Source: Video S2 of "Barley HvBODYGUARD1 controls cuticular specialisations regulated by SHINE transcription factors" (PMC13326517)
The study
The authors study barley mutants with altered surface wax and grain-hull adhesion, and the gene HvBDG1, which encodes an α/β hydrolase. To see where the protein sits in a cell, they tag it with a fluorescent protein and express it transiently in leaves of Nicotiana benthamiana.

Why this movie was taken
It is part of the localisation tests, in which tagged HvBDG1 is compared with markers of known compartments. Living abaxial leaf epidermal cells are filmed by confocal microscopy, 48 or 72 h after Agrobacterium infiltration (which one is not stated for this movie). The plant line expresses ER-HDEL-GFP, a marker of the endoplasmic reticulum lumen (green, judging by the frames). HvBDG1 is fused to RFP (shown as magenta, judging by the frames) and driven by the 35S promoter; the caption writes HvBDG1-RFP, the main text RFP-HvBDG1, so the tagged end is unsure. One merged panel. Scale bar 10 µm. Frame interval and duration are not stated.

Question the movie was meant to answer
Where is tagged HvBDG1 relative to the endoplasmic reticulum marker, and does either signal change position over time?

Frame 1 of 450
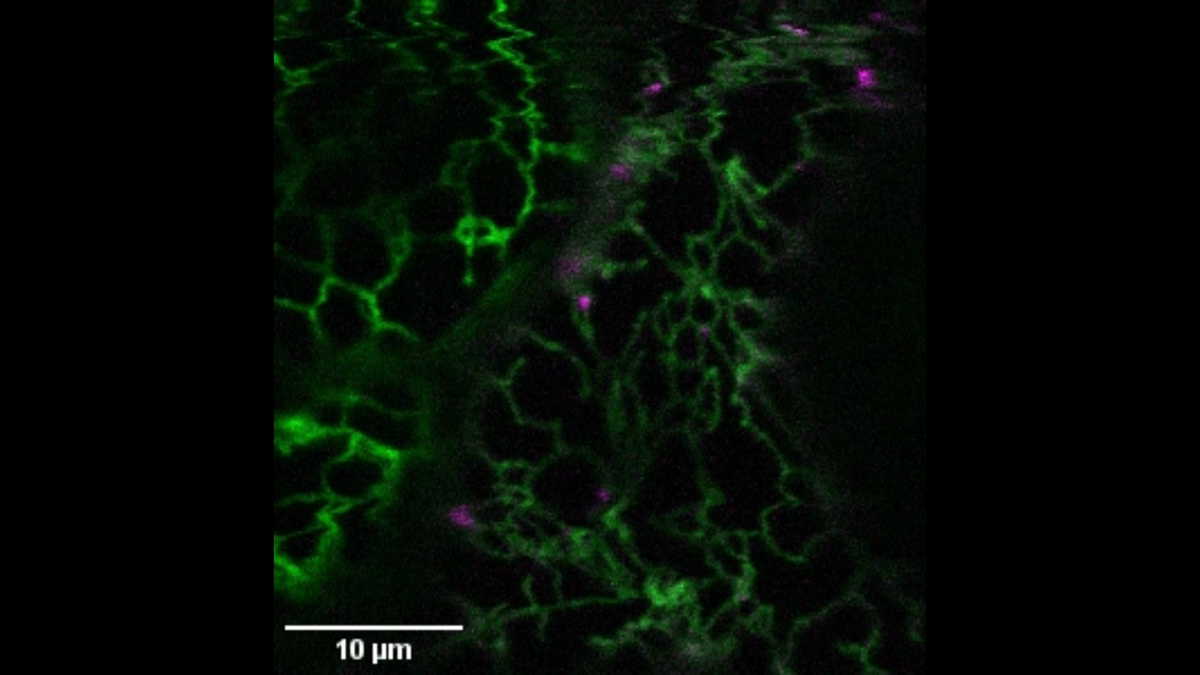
These are neighbouring leaf epidermal cells, seen in the thin layer of cytoplasm pressed between the outer wall and the large central vacuole. Here the endoplasmic reticulum (ER) forms a net of tubules meeting at three-way junctions, with small sheets between some of them, and HDEL-GFP fills its lumen. In plant cells generally, actin and myosin continually remodel this net and carry Golgi bodies and other organelles along it. The experiment asks whether tagged HvBDG1 stays in the ER, leaves it, or moves through compartments associated with it.

Expression appears to be mosaic, as expected after Agrobacterium infiltration. The cell on one side of a diffuse diagonal boundary has a bright ER with open polygons and sheet-like patches but almost no HvBDG1-RFP. The other side carries RFP in two pools: bright bodies up to about 1 µm across, and a weaker signal that traces the same ER tubules as HDEL-GFP. At equal HDEL-GFP brightness, the ER of this cell carries about three times the RFP signal of its neighbour's ER, too much for spill-over from GFP alone. Its ER is dimmer and more finely meshed in places, which could reflect focal depth or the expressed protein. Several RFP bodies lie beside tubules. Their size would suit Golgi bodies or other vesicular compartments, but no marker here identifies them. The jagged ER tubules near the upper cell edge are probably scan distortion, so their shape is not biological. Movement cannot be judged yet.

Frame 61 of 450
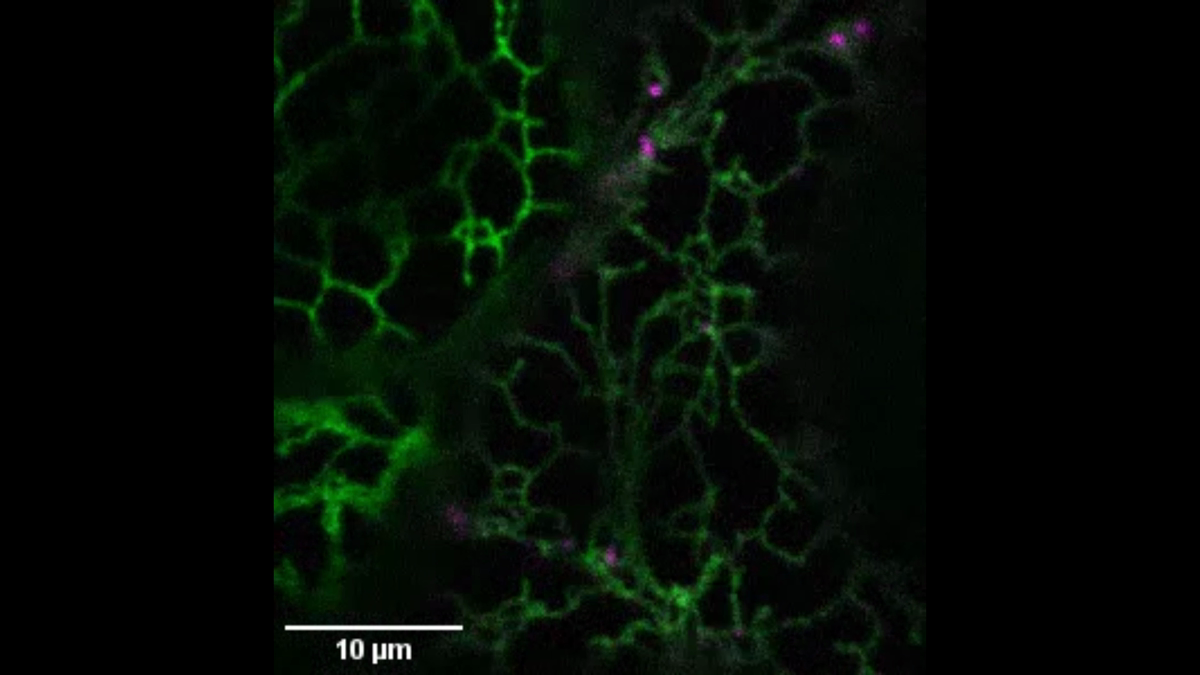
The ER is being remodelled, but unevenly. In the cell with little HvBDG1-RFP, one group of polygons keeps almost the same junctions, while a patch nearby closes and reshapes its openings and gathers HDEL-GFP into thicker, sheet-like ER. In the expressing cell, long tubules come together as a loose strand through the middle of the net, yet several polygons beside it persist. Such a mix of anchored and pulled ER is typical of actin-myosin activity in plant cells, though actin is not labelled here.

Some HvBDG1-RFP bodies hold their place beside the ER, while others change position or leave the focal plane. Near the upper cell edge their number rises from one or two to four in a row, then falls to two, so HvBDG1-RFP is partly in mobile carriers, probably Golgi or post-Golgi bodies. Individual bodies cannot be matched reliably between images, so speeds and routes stay unknown. The straightened upper tubules confirm that the earlier jaggedness was scan distortion.

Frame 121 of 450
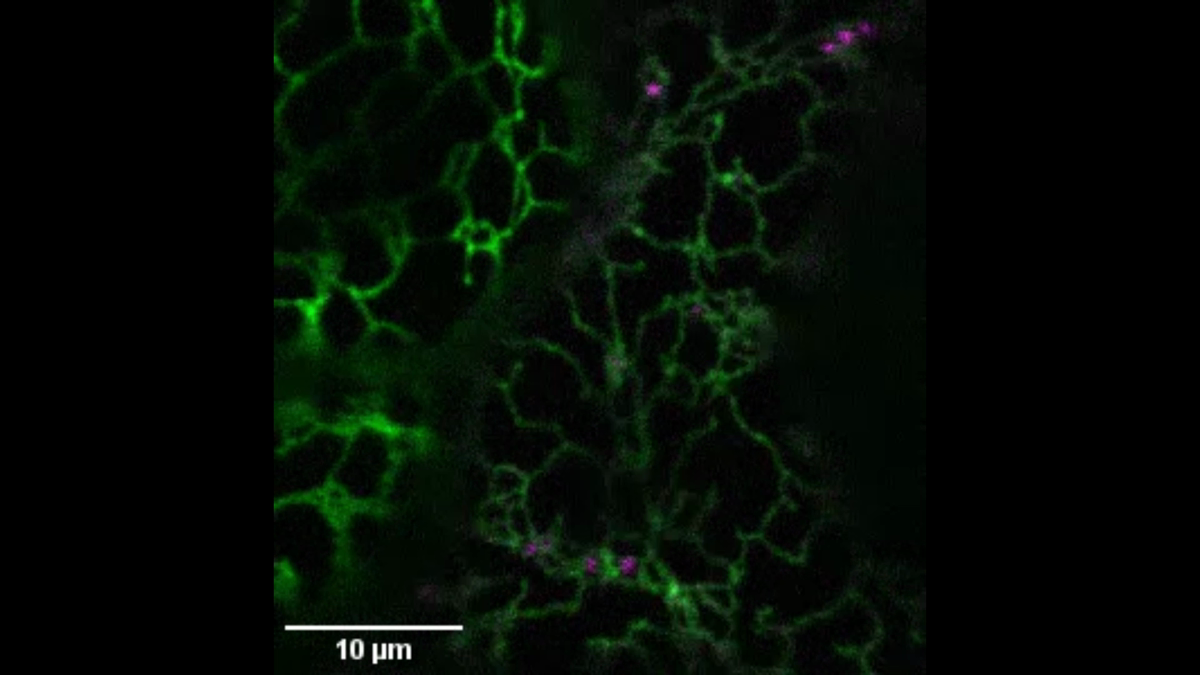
HvBDG1-RFP bodies now show stop-and-go behaviour. One stays beside the same small ER loop throughout, and the pair near the upper cell edge holds its place until a third body joins it. Meanwhile, what is probably one group, first one body and then two, shifts a few micrometres down the diagonal cell border before leaving view. Bodies are also replaced along the lower ER strand. Such pauses and runs are typical of plant Golgi bodies, but could equally be endosomes. The bright bodies sit against the ER as compact spots, while the weaker RFP pool still follows the tubules themselves, so HvBDG1-RFP is both in or on the ER and concentrated in bodies beside it.

The ER changes in both directions. In the expressing cell, several polygons collapse into a compact, fine mesh that then persists, and the central strand loosens, so that bundle was temporary. In the neighbour, thick ER opens into clearer polygons while a nearby junction thickens, suggesting local sheet–tubule exchange. Each image is held for 15 frames, so only four new images fall here: the parked bodies are truly still from one image to the next, but the pace is unknown.

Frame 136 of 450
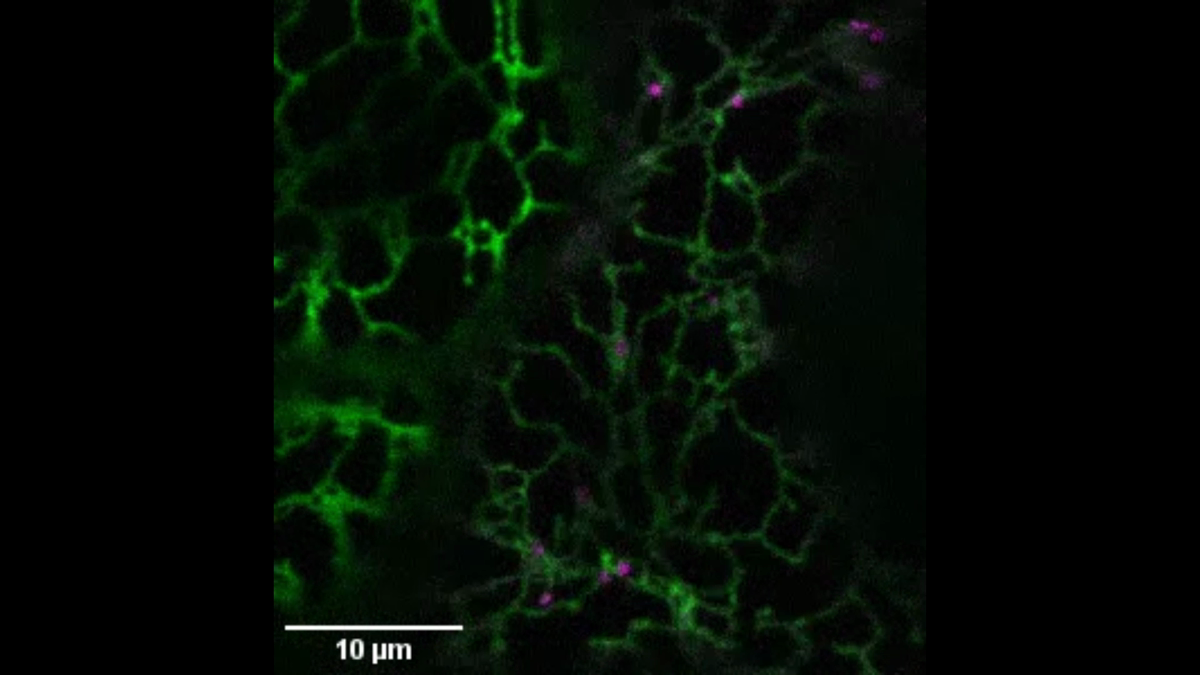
HvBDG1-RFP bodies are being redistributed while a few stay tethered. The body inside the small upper ER loop has not moved, yet a bright one now sits on the nearby ER strand where none was visible. The trio at the upper cell edge has been rearranged, with one body now a few micrometres from the other two. Along the lower strand, two bodies lie closer together and another appears just below. All of this is a single step between two images, too coarse to trace routes. Actin-myosin transport probably drives the changes, though entry from another focal depth could add bodies. One faint body lies inside an ER polygon, away from any visible tubule, so ER contact is common but not universal.

The compact ER mesh in the expressing cell has begun to loosen, so it too was transient. Nearby tubules now outline polygons more completely, while the neighbour's upper network largely holds its junctions, consistent with anchored sites.

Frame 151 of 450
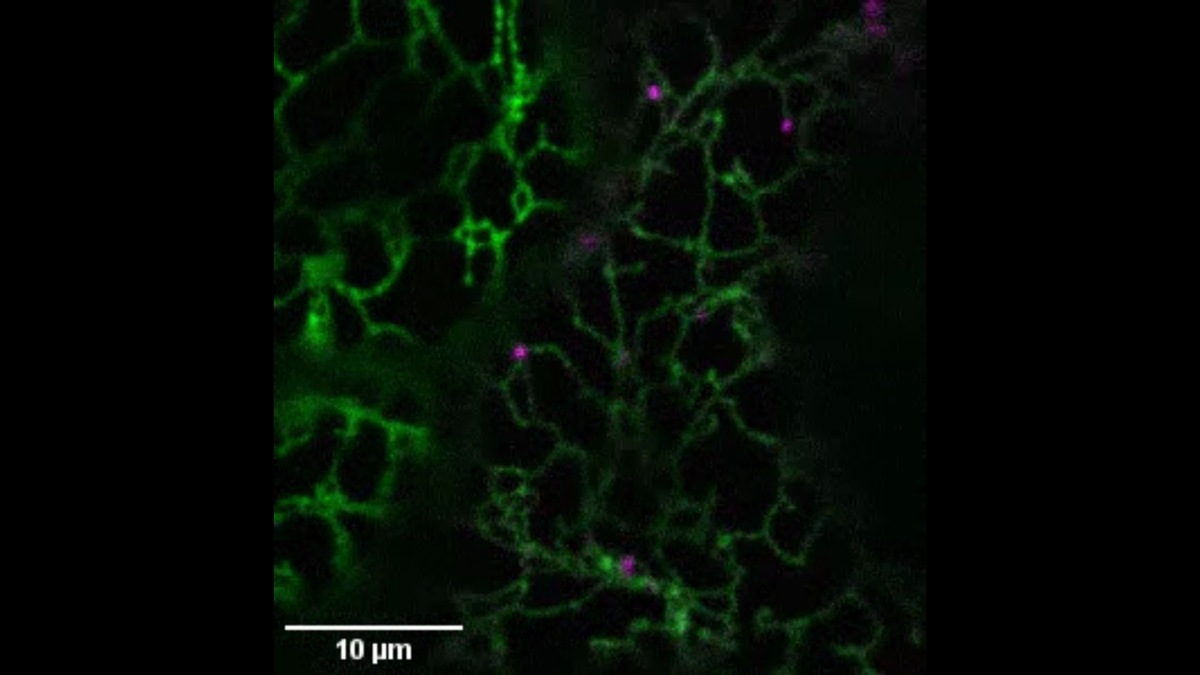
HvBDG1-RFP bodies have been redistributed again, and two now sit at sites of ER remodelling. One lies at the end of a thin tubule reaching into a large upper polygon, about 3 µm from the strand where a body has vanished. It could be that same body, moved with the tubule. Another occupies the bend of a tubule, beside a newly visible ER branch. In other plant cells, Golgi bodies are physically tethered to the ER and can draw tubules with them; that would fit, but endosomes or chance contact remain possible. Along the lower strand most bodies have left view while one persists, and the body by the small upper loop still holds its place.

The compact mesh keeps opening, leaving a thick strand and a clearer polygon. In the neighbour, thickened ER spreads into a small sheet while a nearby junction opens into a tiny ring. Since this cell has little detectable RFP, such remodelling does not require high HvBDG1 expression.

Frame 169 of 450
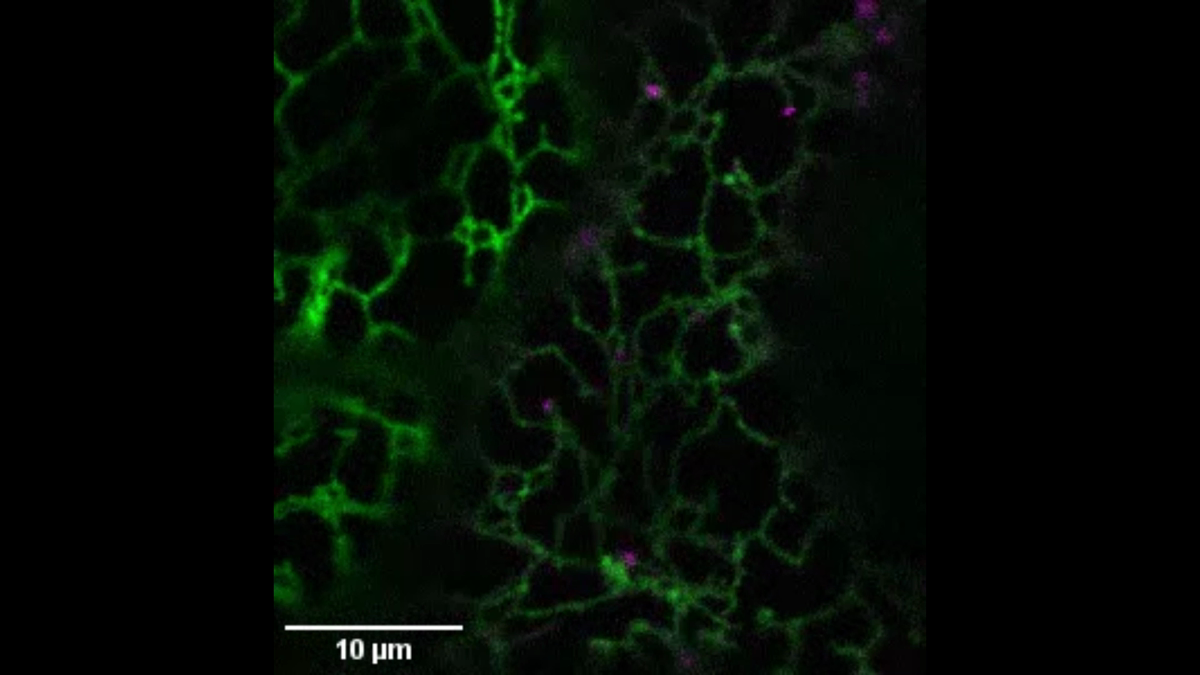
The ER is shifting from sheets and bundles towards open tubules in both cells. In the neighbour, the recent small sheet collapses into a thick strand as its adjoining curved tubule straightens into a sharp three-way junction, as if newly under tension. A compact junction above opens into a ring, while the small polygons between them persist, probably anchored. In the expressing cell, the upper strand loosens into small polygons and the lower mesh opens.

HvBDG1-RFP bodies differ in mobility. Those by the small upper loop and on the lower strand barely move, and the one in the large polygon shifts less than 1 µm. The body at the tubule bend is gone; another lies about 3.5 µm away, beside ER, and the bend has rounded as its branch vanished. One body pulling or following that branch would explain this, but replacement from another depth remains possible. The early images repeat, so these changes may fall within one scan.

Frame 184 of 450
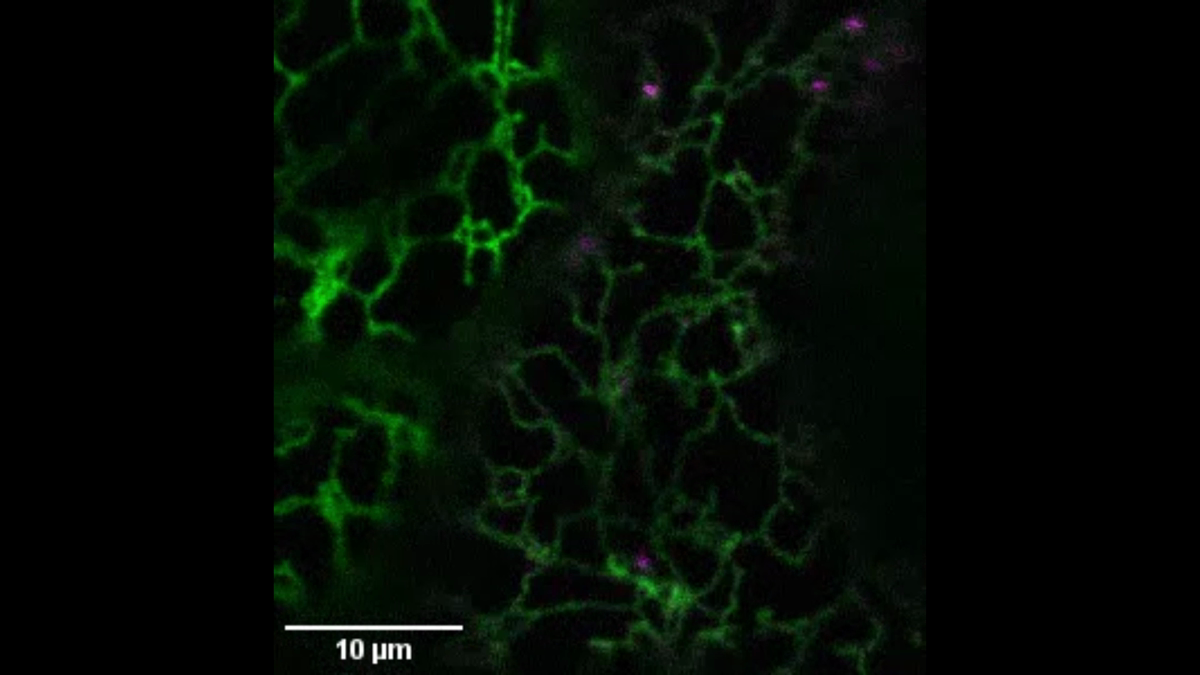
The ER has not continued toward an open tubular net; it is remodelling in both directions. In the neighbour, the upper ring closes and HDEL-GFP gathers into a thicker patch below, while the lower sheet broadens diffusely and the tubule beside it straightens. The small polygons and sharp three-way junction between these sites hold, supporting local anchoring. In the expressing cell, a free tubule end appears to join the central strand, whose parallel tubules now meet in a node, so new connections are forming too.

Three HvBDG1-RFP bodies barely move: those at the small upper loop, near the cell border and on the lower strand. The large-polygon body is replaced by one about 2 µm away at the polygon's rim, perhaps the same body. Another, at a tubule end, has gone, and a thin tubule now crosses that spot. It may have drawn the tubule out, but this was not seen. The later images look like repeats, so rates remain unknown.

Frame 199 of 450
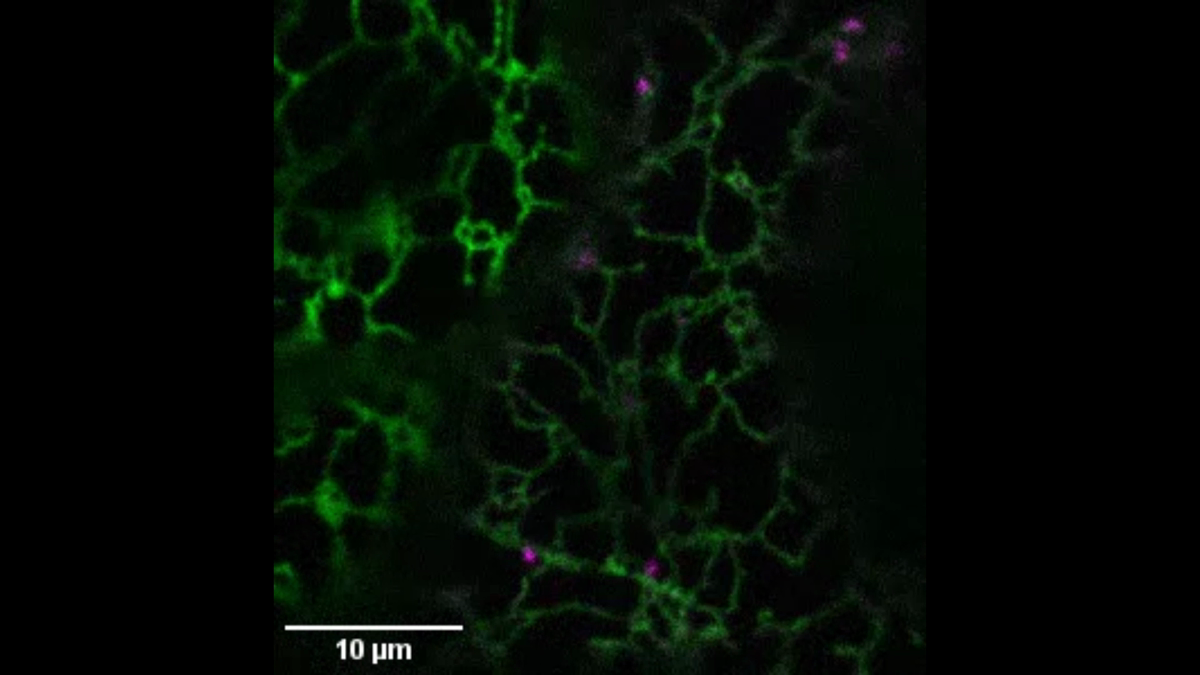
The ER in the neighbour condenses at one site and spreads at another. The thick patch beside the lower polygon shrinks to a compact node on a thinner strand, while diffuse ER broadens a few micrometres away. The paired small rings between these areas and the bright upper strand keep their shape, another sign of local anchoring. In the expressing cell, the lower bundle and a knot by the central loop open into tiny polygons, while a small upper polygon collapses into a strand.

HvBDG1-RFP bodies keep to the ER: one has newly appeared at a junction on the lower strand, while that strand's resident body and the one by the small upper loop each shift under 1 µm. The body near the cell border moves about 1 µm and now meets a tubule end that reaches toward it, which fits tethering but could be chance. Near the upper edge, the large-polygon body has left its place and another lies about 2 µm away, perhaps the same one. The weaker RFP pool still follows the ER strands wherever they have been reshaped, so part of HvBDG1-RFP is in or on the ER itself; this resolution cannot tell lumen from membrane.

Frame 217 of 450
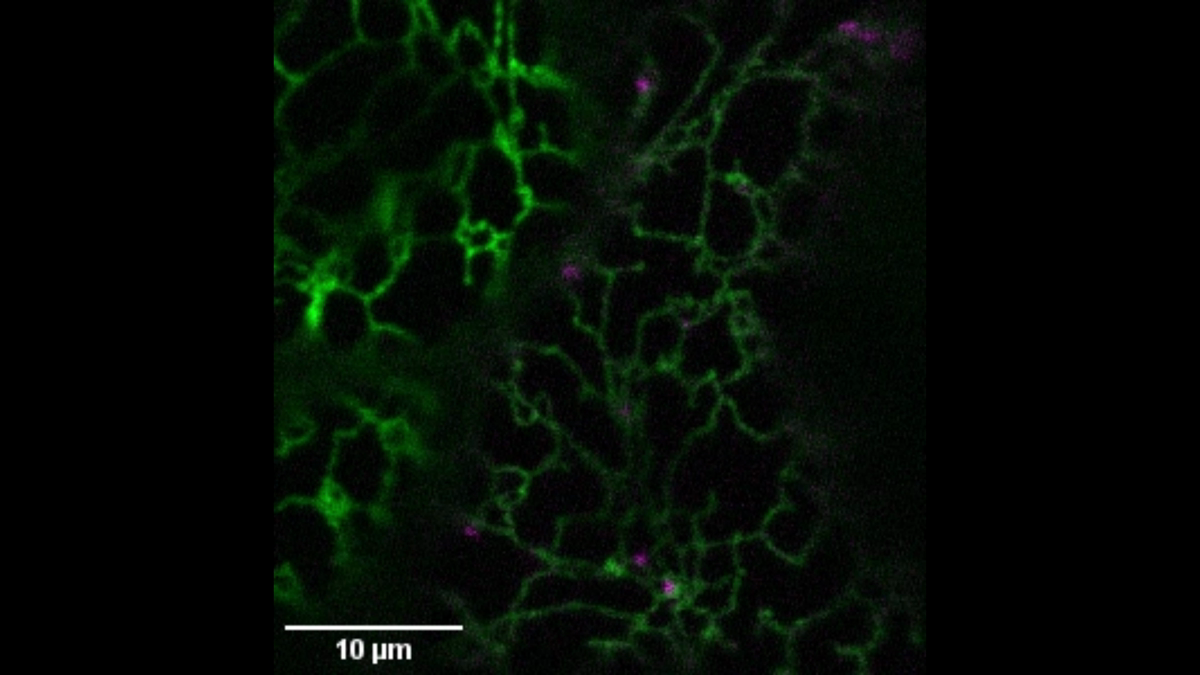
HvBDG1-RFP bodies again divide into parked and mobile ones. The body by the small upper loop stays put, while the resident of the lower strand shifts under 1 µm and another now sits about 2 µm away, over a knot of ER. At the strand's far end, the body that had newly appeared is gone; a dimmer one lies about 3.5 µm off, at a tubule tip. It may have run along the ER, but replacement from another depth is possible. The body near the cell border moves about 1 µm away from the tubule end it had met, and that end stays behind, so stable tethering there now looks less likely.

In the neighbour, the compact ER node becomes a thick strand along the lower polygon and the diffuse sheet narrows, while the paired rings persist. In the expressing cell, upper tubules straighten as if pulled, and the lower strand thins. The last images look like repeats, so these changes came earlier in the interval.

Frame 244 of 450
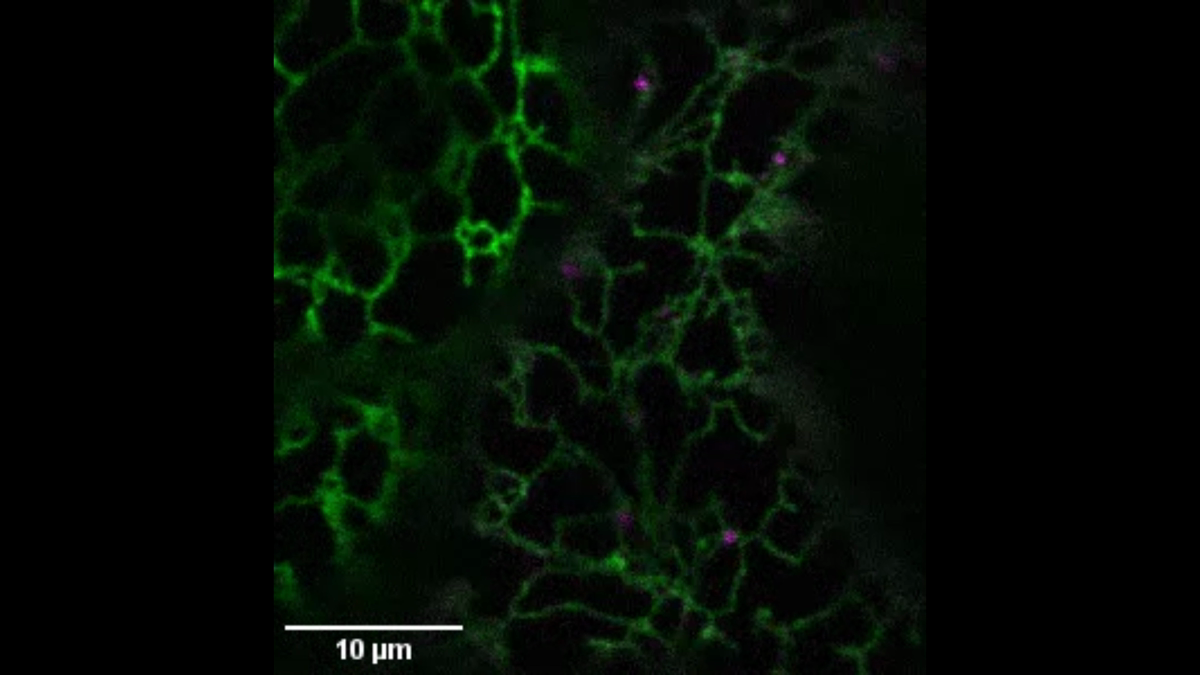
The expressing cell pulls part of its ER taut beside moving HvBDG1-RFP. The rounded central loop becomes angular and the node above it tightens, while a straight strand now runs from that node across the next polygon. A body that first appeared near the cell's far edge then sits about 3 µm further up, less than 1 µm from this strand. This could be one body travelling along stretched ER, as actin-myosin transport would produce, or two different bodies. A hazy sheet carrying both HDEL-GFP and RFP spreads next to it, as expected if the ER pool of HvBDG1-RFP spreads with the membrane, though a tilt in focus could also blend the signals.

The lower strand's long-parked body moves about 2 µm, then pauses, so parking is temporary. Its partner leaves later as the ER knot thins; a body about 4 µm away may be the same one. Bodies by the upper loop and cell border hold still, while the upper-edge group dwindles to one faint body.

In the neighbour, the thick strand thins stepwise into tubules as diffuse ER above it fades, and a bright junction opens. The paired rings persist.

